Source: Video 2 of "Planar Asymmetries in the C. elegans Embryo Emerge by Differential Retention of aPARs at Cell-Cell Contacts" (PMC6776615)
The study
The authors film living early C. elegans embryos to ask how the contractile actomyosin layer under the cell membrane and the anterior/apical polarity proteins (PARs) behave at cell surfaces and cell-cell contacts, around the time when left-right symmetry is broken. They compare normal embryos with RNAi-treated and mutant ones.

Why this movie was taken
It is part of the basic description of normal (wild-type, untreated) embryos, here viewed from the right side; a companion movie shows the left side. Green is NMY-2::GFP, non-muscle myosin II heavy chain; magenta is mCherry::PAR-6, a polarity protein. Spinning disk confocal, apparently a projection of sections near the surface facing the viewer. The printed clock (h:min:s) runs from 00:00:00 to 00:10:40 over 65 frames, about 10 s apart. The legend gives time relative to completion of division of the cell ABp; whether the printed zero is exactly that moment is unsure. The cells are not labelled in the frames. Scale bar 5 µm.

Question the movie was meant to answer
How are myosin and PAR-6 distributed in cells on the right side of the embryo, and does this change over time or differ between cells?

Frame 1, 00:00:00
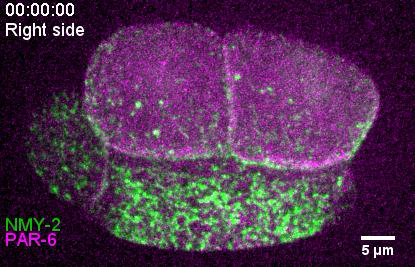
This is a *C. elegans* embryo at about the six-cell stage, when ABa and ABp have each divided into left and right daughters. If dorsal is up, a right-side view puts anterior to the right. The two large upper cells are then probably ABpr and ABar, the broad cell below them EMS, and the cell at the posterior end P2. Non-muscle myosin II (NMY-2) pulls on actin beneath the membrane, producing tension, cortical flow and cytokinetic furrows. PAR-6 acts with PAR-3, PKC-3 and CDC-42; in other work on early embryos, this group becomes enriched on contact-free surfaces as cell contacts exclude it. The movie asks whether cells on this side organise the two systems differently as left-right asymmetry arises.

They already differ. The presumed EMS carries a dense network of myosin clusters across its exposed cortex, suggesting a strongly contractile state, with little PAR-6 signal. P2 has sparser foci. The AB daughters show the reverse: diffuse PAR-6, only scattered myosin foci, and both proteins along their shared contact and their border with EMS. PAR-6 is strongest at the anterior AB daughter's edge against EMS, with myosin partly offset toward EMS. Some border signal may come from membranes seen edge-on. One frame cannot show flow, or whether the AB cortex is quiet because division has just ended.

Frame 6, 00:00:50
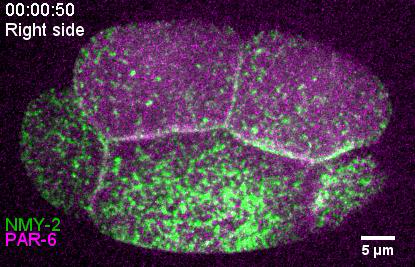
The AB daughters are probably leaving mitosis: their rounded lower edges flatten against EMS, and the meeting point of ABpr, ABar and EMS sharpens as their shared contact tilts. Over 50 seconds their exposed cortex gains many small NMY-2 foci, most clearly in ABar during the last 10 to 20 seconds. This supports the idea that their earlier quiet was partly a post-division state. PAR-6 stays diffuse there and along the borders.

In EMS, the dense NMY-2 network pulls back from the anterior margin and from much of the AB border, gathering posteriorly and ventrally and leaving a widening sparse zone. Foci near the anterior margin move posteriorly by roughly 1.5 to 2 µm every 10 seconds, those at mid-cell by about 0.5 µm, and those in the posterior half hardly at all. The network therefore converges by contractile cortical flow rather than only disassembling in front, or the whole cell rolling, although the arriving neighbour may help to push it.

That neighbour, anterior to EMS and probably ABal, comes into view from about 30 seconds, with abundant NMY-2 and a brighter, PAR-6-containing edge facing EMS. It and P2 may be pressing outward, or a focus shift may expose more of their surfaces.

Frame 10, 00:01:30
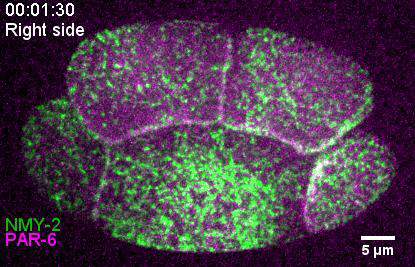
The right AB daughters are now organising their newly active cortex unevenly. ABar's NMY-2 foci, still scattered at 1:00, become densest in its posterior half beside ABpr by 1:20 to 1:30, leaving the central-anterior surface sparser and the anterior margin lined with myosin. The foci shift by only 0.2 to 0.3 µm per 10 seconds up to 1:20 while the amount of myosin climbs, so local assembly probably outweighs transport at this stage. ABpr gains foci later, mostly posteriorly, while a strip above EMS stays myosin-poor with diffuse PAR-6.

In EMS, NMY-2 now concentrates mid-cell and reaches dorsally toward the three-cell junction, so the ventral gathering I described did not persist. The wedge under ABar stays nearly clear, and the AB border arches, probably as forces between these cells rebalance.

ABal extends anteriorly as ABar's anterior end retreats, and its lengthening contact with EMS carries both proteins. This fits the known left-right skew that places left AB daughters ahead of right ones, though slight embryo rotation could contribute.

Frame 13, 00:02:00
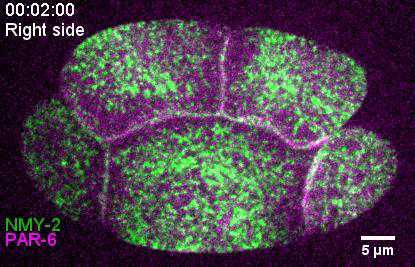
The AB daughters are rapidly building a contractile cortex. In ABar, NMY-2 spreads from the posterior half over the formerly sparse anterior surface, while a myosin-poor strip opens beside ABpr. The posterior-central cortex just beyond this strip remains ABar's densest part, so the posterior bias persists but has shifted away from the contact. ABpr follows, with its sharpest rise in the last 10 to 20 seconds: a dense dorsal and central network that ends abruptly above a ventral zone of diffuse PAR-6. Foci beside the shared contact move away from it, while the overall increase implies that new myosin is also assembling, probably through renewed RHO-1 activity.

EMS changes the opposite way: its mid-cell concentration loosens into a more even network with short curved rows, partly refilling the wedge under ABar, while a narrow margin along the AB border clears. The difference between EMS and the AB cells is therefore shrinking.

The borders retain PAR-6, but ABar's anterior margin loses its myosin lining. ABar's ventral end rounds into a lobe between EMS and ABal, consistent with rising cortical tension.

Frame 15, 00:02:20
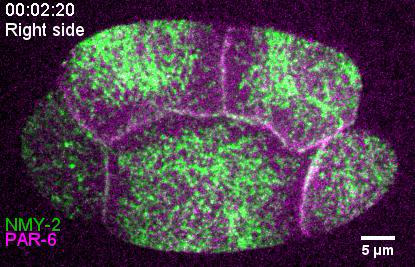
The AB daughters are now gathering their contractile cortex away from cell contacts. By 2:10, ABpr loses the scattered NMY-2 foci beside ABar, and by 2:20 its network is much denser dorsally and posteriorly, with a sharp edge. Both cells now have a myosin-poor strip flanking their shared contact. The foci beside this strip move in opposite directions, posteriorly in ABpr and anteriorly in ABar, each by roughly 0.5 to 0.7 µm per 10 seconds, while foci nearer the middle of each cell move less. This is the pattern expected of contractile flow drawing cortex away from a contact, although myosin also assembles along the way.

ABar condenses less uniformly: a posterior-central patch brightens while gaps open toward its anterior side, leaving a strand of myosin above the ventral lobe. That lobe changes from round to angular as its contacts with EMS and ABal straighten, so its rounding was brief; tension may now be pulling along these contacts.

EMS also clears more of its AB border and its margin against ABal, while remaining myosin-rich centrally. PAR-6 stays diffuse in the cleared zones and lines the contacts, most strongly around ABal, so it does not visibly follow NMY-2 into the dense patches.

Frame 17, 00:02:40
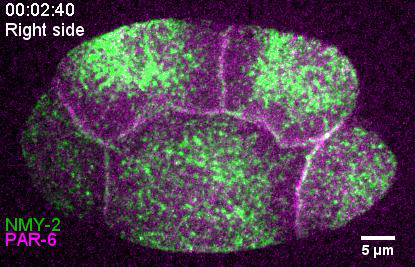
The AB daughters now have denser contractile cortex than EMS, reversing the difference seen at the start. ABpr's NMY-2 compacts into a dorsal-posterior cap with very bright clumps, while its ventral third is nearly cleared and keeps diffuse PAR-6, as flow away from the EMS and P2 contacts would produce. ABar gets there differently: the strand above its lobe breaks up by 2:30, and by 2:40 the anterior gaps have largely filled, joining the posterior patch to the anterior surface. The gaps were therefore temporary, probably reflecting local myosin assembly and redistribution. EMS dims and coarsens into separate clusters, suggesting that its contractile phase is easing, though a focus change could contribute.

ABar's ventral corner shifts posteriorly by about 2 µm over EMS, its lower edge flattens, and ABpr bulges slightly over P2. The right AB pair thus continues to move back relative to ABal. Both proteins brighten where ABar, ABal and EMS meet, possibly because the junction carries more tension.

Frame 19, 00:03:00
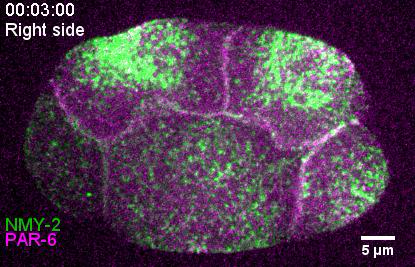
Contractile cortex in the AB daughters keeps concentrating. In ABpr, NMY-2 packs into an almost continuous dorsal patch, while the strips along the ABar, EMS and P2 contacts stay nearly clear. By 3:00 the dorsal outline dips beside this patch, which could mean that contraction is pulling the surface inward, though neighbouring cell movement could also do this. ABar's ventral zone clears by 2:50 as NMY-2 piles up at its border. The patch then opens into a coarse mesh, so ABar condenses less completely. PAR-6-rich spots mixed with NMY-2 at its anterior edge slightly weaken my view that PAR-6 stays out of dense patches.

ABal begins a similar redistribution, thinning its myosin near ABar and EMS and enriching it anteriorly. Its junction with ABar and EMS moves ventrally by several micrometres, lengthening the ABar–ABal contact. Myosin-bright spots now lie along that contact, so the earlier bright junction need not reflect special tension there. EMS and P2 lose NMY-2 further; EMS may be approaching division.

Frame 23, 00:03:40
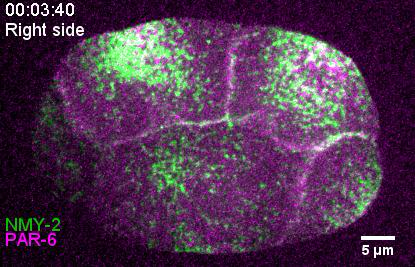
PAR-6 is now joining the contractile caps of the AB daughters. In ABar, PAR-6 puncta multiply through the anterior-dorsal surface, most clearly by 3:30, and sit both beside NMY-2 clusters and overlapping them. ABpr's cap gains overlap dorsally by 3:40. My earlier view that PAR-6 stays out of dense myosin no longer holds. In the zygote, cortical flow carries PAR clusters; similar transport is plausible here, though local recruitment would look alike.

Meanwhile the caps loosen: ABpr sheds scattered foci toward EMS and ABar, and ABar's mesh spreads ventrally, with short rows beside ABal by 3:40. The strip along their shared contact stays sparse.

EMS fades to a low around 3:20 to 3:30, then by 3:40 gathers foci below ABpr and ventrally, perhaps an early step toward division. ABar's anterior notch with ABal fills as their contact shifts about 2 µm ventrally. P2 and its EMS border fade, probably as tilt or focus change takes them out of view, so their dimming need not mean myosin loss.

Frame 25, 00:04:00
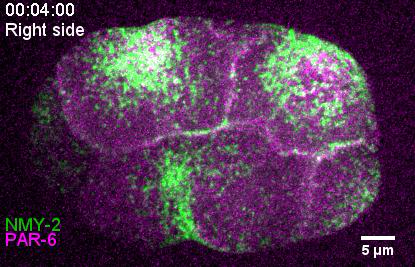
EMS has entered cytokinesis. The two NMY-2 clusters I saw at 3:40, below ABpr and at the ventral edge, join by 3:50 into a band across the cell, which compacts by 4:00 as the ventral outline notches at its end. This is probably the contractile ring starting to pull the membrane in, first visibly on the ventral side, and it supports my guess that the regained foci preceded division. The band lies posterior to the middle of EMS, as expected for a division into a smaller posterior E and a larger anterior MS. Scattered foci persist mainly on the prospective MS side; flow or local recruitment could feed the ring.

The AB caps keep gathering PAR-6. In ABar it concentrates centrally with NMY-2 around it, while in ABpr the two overlap most strongly in the anterior part of the cap. A row of foci flanks ABpr's cap at 3:50 but is already more broken by 4:00. NMY-2 also brightens along the ABpr–EMS contact just anterior to the ring, possibly reflecting local tension.

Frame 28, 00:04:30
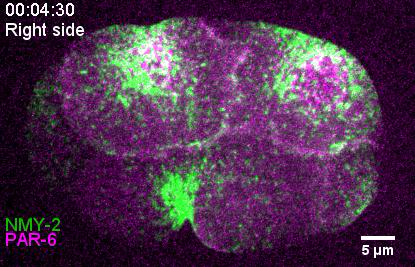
EMS's contractile ring now closes from one side. The ventral notch deepens by roughly 2 to 3 µm, while the NMY-2 band shortens from nearly the full height of the cell into a dense wedge at the furrow tip, and its dorsal end draws away from ABpr. Only scattered foci still bridge toward that contact, where no indentation shows. The ring therefore seems to be pulling the free ventral surface in first, perhaps because the dorsal side is held by its neighbours. Prospective MS rounds out beside the furrow. Prospective E stays myosin-poor, so cortical contractility is concentrated at the division site.

In the AB daughters, PAR-6 and NMY-2 are sorting apart within the caps. ABar's PAR-6 condenses into a core bordered by myosin; in ABpr, PAR-6 collects anteriorly and dense myosin posteriorly and ventrally, with some overlap remaining. Relative movement or unequal turnover could produce this. Both proteins fade along the ABar–ABpr contact, and NMY-2 dims at the ABpr–EMS contact, though tilt or focus could contribute.

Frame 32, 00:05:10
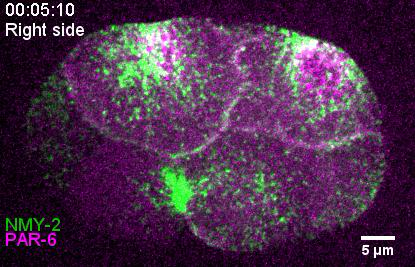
The EMS ring keeps closing and now seems to engage its dorsal side. NMY-2 compacts from a broad wedge into a narrow bar, its ventral end moving about 2 µm inward; from 4:50 the bar's dorsal end shows short parallel prongs, probably aligning bundles. Above it, ABpr's lower edge, smooth at 4:30, dips roughly 1 to 1.5 µm into a shallow point by 5:10. The ring may be drawing this contact in, or ABpr may be pressing into the developing cleft. Prospective MS regains NMY-2 foci from 4:50, reaching its central surface, so contractility is no longer confined to the ring.

In the AB daughters, the caps loosen while their sorting persists. ABar keeps a PAR-6 core with a thinning myosin border, and overlap now mainly dorsal-posterior. ABpr's dense myosin breaks into foci spreading ventrally, leaving PAR-6 anterior-dorsal. Their shared contact again carries both proteins clearly, so its earlier fading was probably tilt or focus. The myosin-bright stretch between ABar and ABal thins along that contact.

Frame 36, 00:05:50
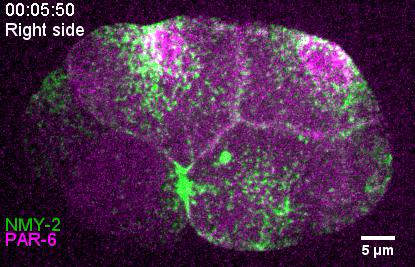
The EMS ring has closed up against ABpr. Dorsal strands of NMY-2 reach ABpr's lower edge by 5:20, the gap is gone by 5:30, and myosin then spreads as two short prongs along ABpr's contacts with prospective E and MS. ABpr's rounded ventral edge becomes a V whose tip sinks roughly 2 µm, so ABpr is wedging into the cleft; this supports dorsal engagement, whether ABpr is pulled in or pushes.

Prospective MS strengthens its NMY-2 clusters centrally and ventrally, while E stays sparse. From 5:30 a round, NMY-2-rich body about 2 µm wide appears within MS's outline and moves toward the ABpr contact. It may be an earlier division's remnant coming into focus, or a new myosin-rich structure; I cannot tell which.

In both AB daughters, PAR-6 condenses further, most clearly in ABar by 5:50, with NMY-2 mainly at the flanks. Their bent shared contact straightens, probably as forces at its MS junction rebalance.

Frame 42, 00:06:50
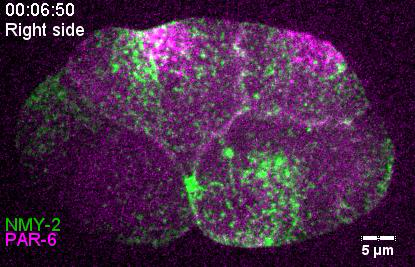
Prospective MS is now rebuilding a contractile cortex as cytokinesis ends. From 6:00 its NMY-2 foci gather into a dense central-anterior field, with a sharp edge facing ABal and a cleared zone below ABar, echoing the AB daughters' earlier clearing near contacts. A strand of foci links this field to the ring remnant, clearest at 6:30, then breaks up, so the connection was brief. The remnant compacts, loses its prongs along ABpr by 6:40 and lies mainly on the E–MS contact, while MS rounds out against ABpr. E stays sparse, apart from faint ventral foci.

MS's round body vanishes at 6:20 and returns by 6:40. Movement in depth would explain this, favouring an internal body such as a division remnant over a new cortical structure.

The AB daughters' myosin disperses into coarse foci reaching formerly sparse zones, most widely at 6:50, yet PAR-6 stays concentrated dorsally. Its retention therefore does not require dense surrounding myosin; the cells may be approaching division. P2 reappears with NMY-2, supporting tilt or focus as the cause of its earlier fading.

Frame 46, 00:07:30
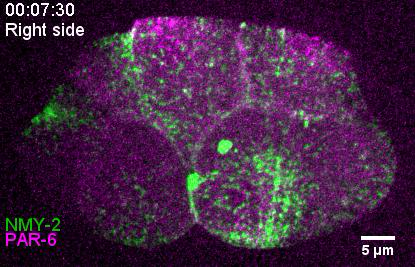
The AB daughters are dissolving their polarised caps. PAR-6 fades and spreads into scattered puncta, from about 7:10 in both cells, leaving only a weak dorsal bias by 7:30. Its persistence without dense myosin was therefore short-lived; the cells may be resetting their cortex before mitosis.

In ABpr, the dorsal dip becomes a steep step, lined by both proteins from 7:10, while NMY-2 foci trail ventrally from it. This could be a membrane fold or a contact with an overlapping neighbour, so some "posterior ABpr" myosin I described may belong to another cell.

P2 compacts broad NMY-2 into a narrow wedge, sharpest at 7:30, perhaps the start of its division, though tilt could contribute.

MS draws its field into a denser anterior-to-ventral band with a linear streak. The strand to the ring remnant re-forms at 7:00 and again by 7:20, so this link is recurrent. The round body stays beneath ABpr, and E gains sparse ventral foci.

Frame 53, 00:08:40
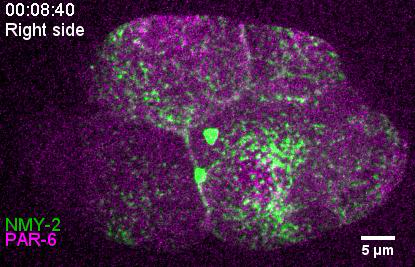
Prospective MS now builds a polarised cap like those of the AB daughters. PAR-6 puncta gather from 7:40 and form a central core by 8:20 to 8:40, while the linear NMY-2 streak broadens into a coarse arc on the core's anterior side, overlapping along its edge. Foci across MS move dorsally by roughly 0.6 µm per 10 seconds, and those behind the cap anteriorly as well, while the ring remnant barely shifts. The centre of the PAR-6 gathering also moves dorsally and anteriorly, from near the ventral edge to mid-cell. Shared flow would explain this, though turning of the cell or new recruitment could contribute. PAR-6 thus again follows myosin, here within minutes of cytokinesis. E gains scattered foci but no comparable cap. The strand to the ring remnant keeps re-forming.

ABpr withdraws from the E–MS cleft: the contact above the remnant lengthens from about 2 to 6 µm as ABpr's V-shaped tip blunts. ABpr and ABar both look rounder, consistent with approaching mitosis, although embryo tilt probably contributes. ABpr's dorsal step disappears by 8:00, leaving foci across one smooth surface; this favours a fold over a neighbouring cell. ABpr also keeps some dorsal PAR-6.

P2's wedge flattens into a thin line and leaves view by 8:20. No furrow is resolved, but the wedge formed about 3.5 minutes after EMS's ring, close to the delay between EMS and P2 division in the companion left-side embryo, so division of P2 remains likely.

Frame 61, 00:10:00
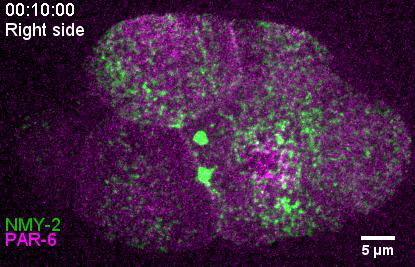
Prospective MS completes its polarised cap, and the cap's myosin then breaks up while PAR-6 stays together, the same order as in the AB daughters, though here much myosin remains. NMY-2 condenses on the dorsal and anterior sides of the PAR-6 core by 8:50 to 9:10, and at 9:20 the strand to the ring remnant is at its clearest. The dorsal arc then fragments, leaving separate clusters and a bright ventral clump by 10:00. PAR-6 meanwhile tightens, most compactly at 9:50, overlapping NMY-2 mainly anteriorly. Unequal turnover could explain this: myosin foci are probably short-lived, whereas PAR-6 persists once gathered. E gains no comparable cap, but PAR-6 begins to rise faintly over its ventral-central surface, most clearly by 9:50 to 10:00, while E's dorsal part stays unchanged.

The E–MS contact bows toward MS beside the remnant and fades, as if E were rounding, while the round body shifts about 1.5 µm posteriorly.

ABar loses the myosin-lined margin facing MS, making that border hard to trace, perhaps because the contact tilts. ABpr stays rounded, with dispersed foci and weak dorsal PAR-6. Neither AB cell shows a furrow, so approaching mitosis remains a guess.

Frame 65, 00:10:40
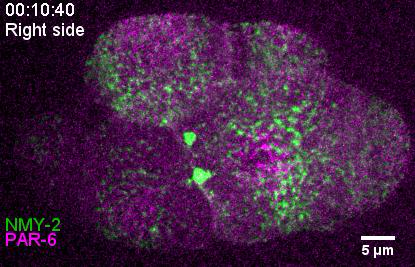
Prospective MS keeps its PAR-6 core among thinner, reshaped myosin. The bright ventral NMY-2 clump breaks up by 10:20, and by 10:40 coarse foci form an arc from the dorsal to the anterior and ventral sides of the core, still less dense than around 9:00. PAR-6 spreads along the core's anterior side at 10:20, then persists as patches and short streaks, which still fits slower turnover than myosin.

E now seems to be starting a cap of its own. Its ventral-central PAR-6 patch strengthens to about a third above the rest of its surface, far weaker than the core in MS, and at 10:40 a curved row of NMY-2 foci partly encircles it. The row appears in only one frame, so a fold or an overlapping neighbour cannot be excluded, but the PAR-6 rise has lasted about a minute. E may therefore follow the same course later than MS rather than lack it.

The round body moves about 1.5 µm posteriorly and reaches the E–MS contact just ventral to ABpr, while the ring remnant shifts less. Midbodies of earlier divisions keep NMY-2 and are taken up by neighbouring or daughter cells (PMC5087666), so this is probably one of them.

ABpr's foci lie mainly posterior-ventrally, opposite weak dorsal PAR-6, while ABal's become fainter. The movie ends without AB furrows, leaving mitotic entry unconfirmed.

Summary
ABpr, ABar and later prospective MS pass through a similar sequence: NMY-2 builds on the exposed cortex, withdraws from cell contacts and gathers into a cap, PAR-6 joins late, and the myosin then thins while PAR-6 stays longer. At 0:00 the presumed EMS has a dense myosin network, which converges from its anterior margin during the first minute, while ABpr and ABar are nearly bare with diffuse PAR-6, probably because they have just divided. The AB cells gain foci from about 0:50, at first mostly by local assembly. From about 1:50 foci beside their shared contact move away from it in opposite directions, at roughly 3 to 4 µm per minute, and by 2:20 to 3:00 myosin is concentrated away from contacts, while EMS dims. From 3:00 to 3:30 PAR-6 gathers in the AB caps, then partly sorts from myosin. It remains dorsal as myosin disperses at 6:50, and weakens sharply by 7:20 to 7:30. EMS forms a contractile ring at 3:50 to 4:00, which closes from the ventral side and reaches ABpr by about 5:30. Of its daughters, MS rebuilds a myosin field from about 6:00 and a PAR-6 core by 8:20 to 8:40, while E stays sparse and gains only a faint PAR-6 patch from about 9:50. At 10:40 MS still has its core, flanked by thinner, remodelling myosin.

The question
Both distributions change over time and differ between cells. NMY-2 is dense in EMS but scarce in the AB daughters at 0:00; by 2:40 this reverses. ABpr and ABar each form a myosin cap away from contacts (2:20), ABpr's more compact. PAR-6 starts diffuse and along contacts, enters the caps by 4:00, and persists dorsally after myosin disperses (6:50). EMS itself shows dense myosin without a PAR-6 cap. MS repeats the sequence as far as a PAR-6 core with thinning myosin; E shows at most its beginning (10:40). The movie answers clearly for the exposed surfaces of ABpr, ABar and the EMS lineage, but only partly for contacts, P2 and ABal, where tilt and focus interfere. It shows directed movement of myosin away from contacts, but not what drives it, and cannot by itself show left-right differences. Cell identities are inferred.

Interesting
First, PAR-6 gathers after myosin in ABpr, ABar and MS, and outlasts it in the AB cells; in MS the myosin has only thinned when the movie ends. Contractile flow may collect PAR-6, which then turns over more slowly; in MS both move dorsally together. The order is fairly certain, the mechanism is not. Faster imaging with particle tracking, FRAP of both proteins, and rapid NMY-2 inactivation before or after cap formation would test it.

Second, E lags its sister MS: MS has a PAR-6 core by 8:40, whereas E has only a weak patch after 9:50. In companion films of PAR-3, E also gains a cap, but later than MS, so delay is more likely than absence. Fate, contacts or cell-cycle length could set it. I am fairly sure of the difference, less of E's cap here. Longer imaging from several sides, and embryos in which Wnt or P2 signalling is disrupted so that EMS divides into two MS-like cells, would separate these.

Third, EMS's ring closes from its free ventral side, as in the companion left-side embryo, and ABpr then wedges into the cleft before withdrawing. Adhesion could restrain the dorsal side, ABpr could push, or the ring itself could be unequal, as in the one-cell zygote, where anillin makes furrowing one-sided without neighbours (PMC12013513). The one-sided closure is fairly certain, the cause speculative. Laser cutting of the ring or the ABpr cortex, reduced adhesion, anillin depletion and volumetric imaging would help.

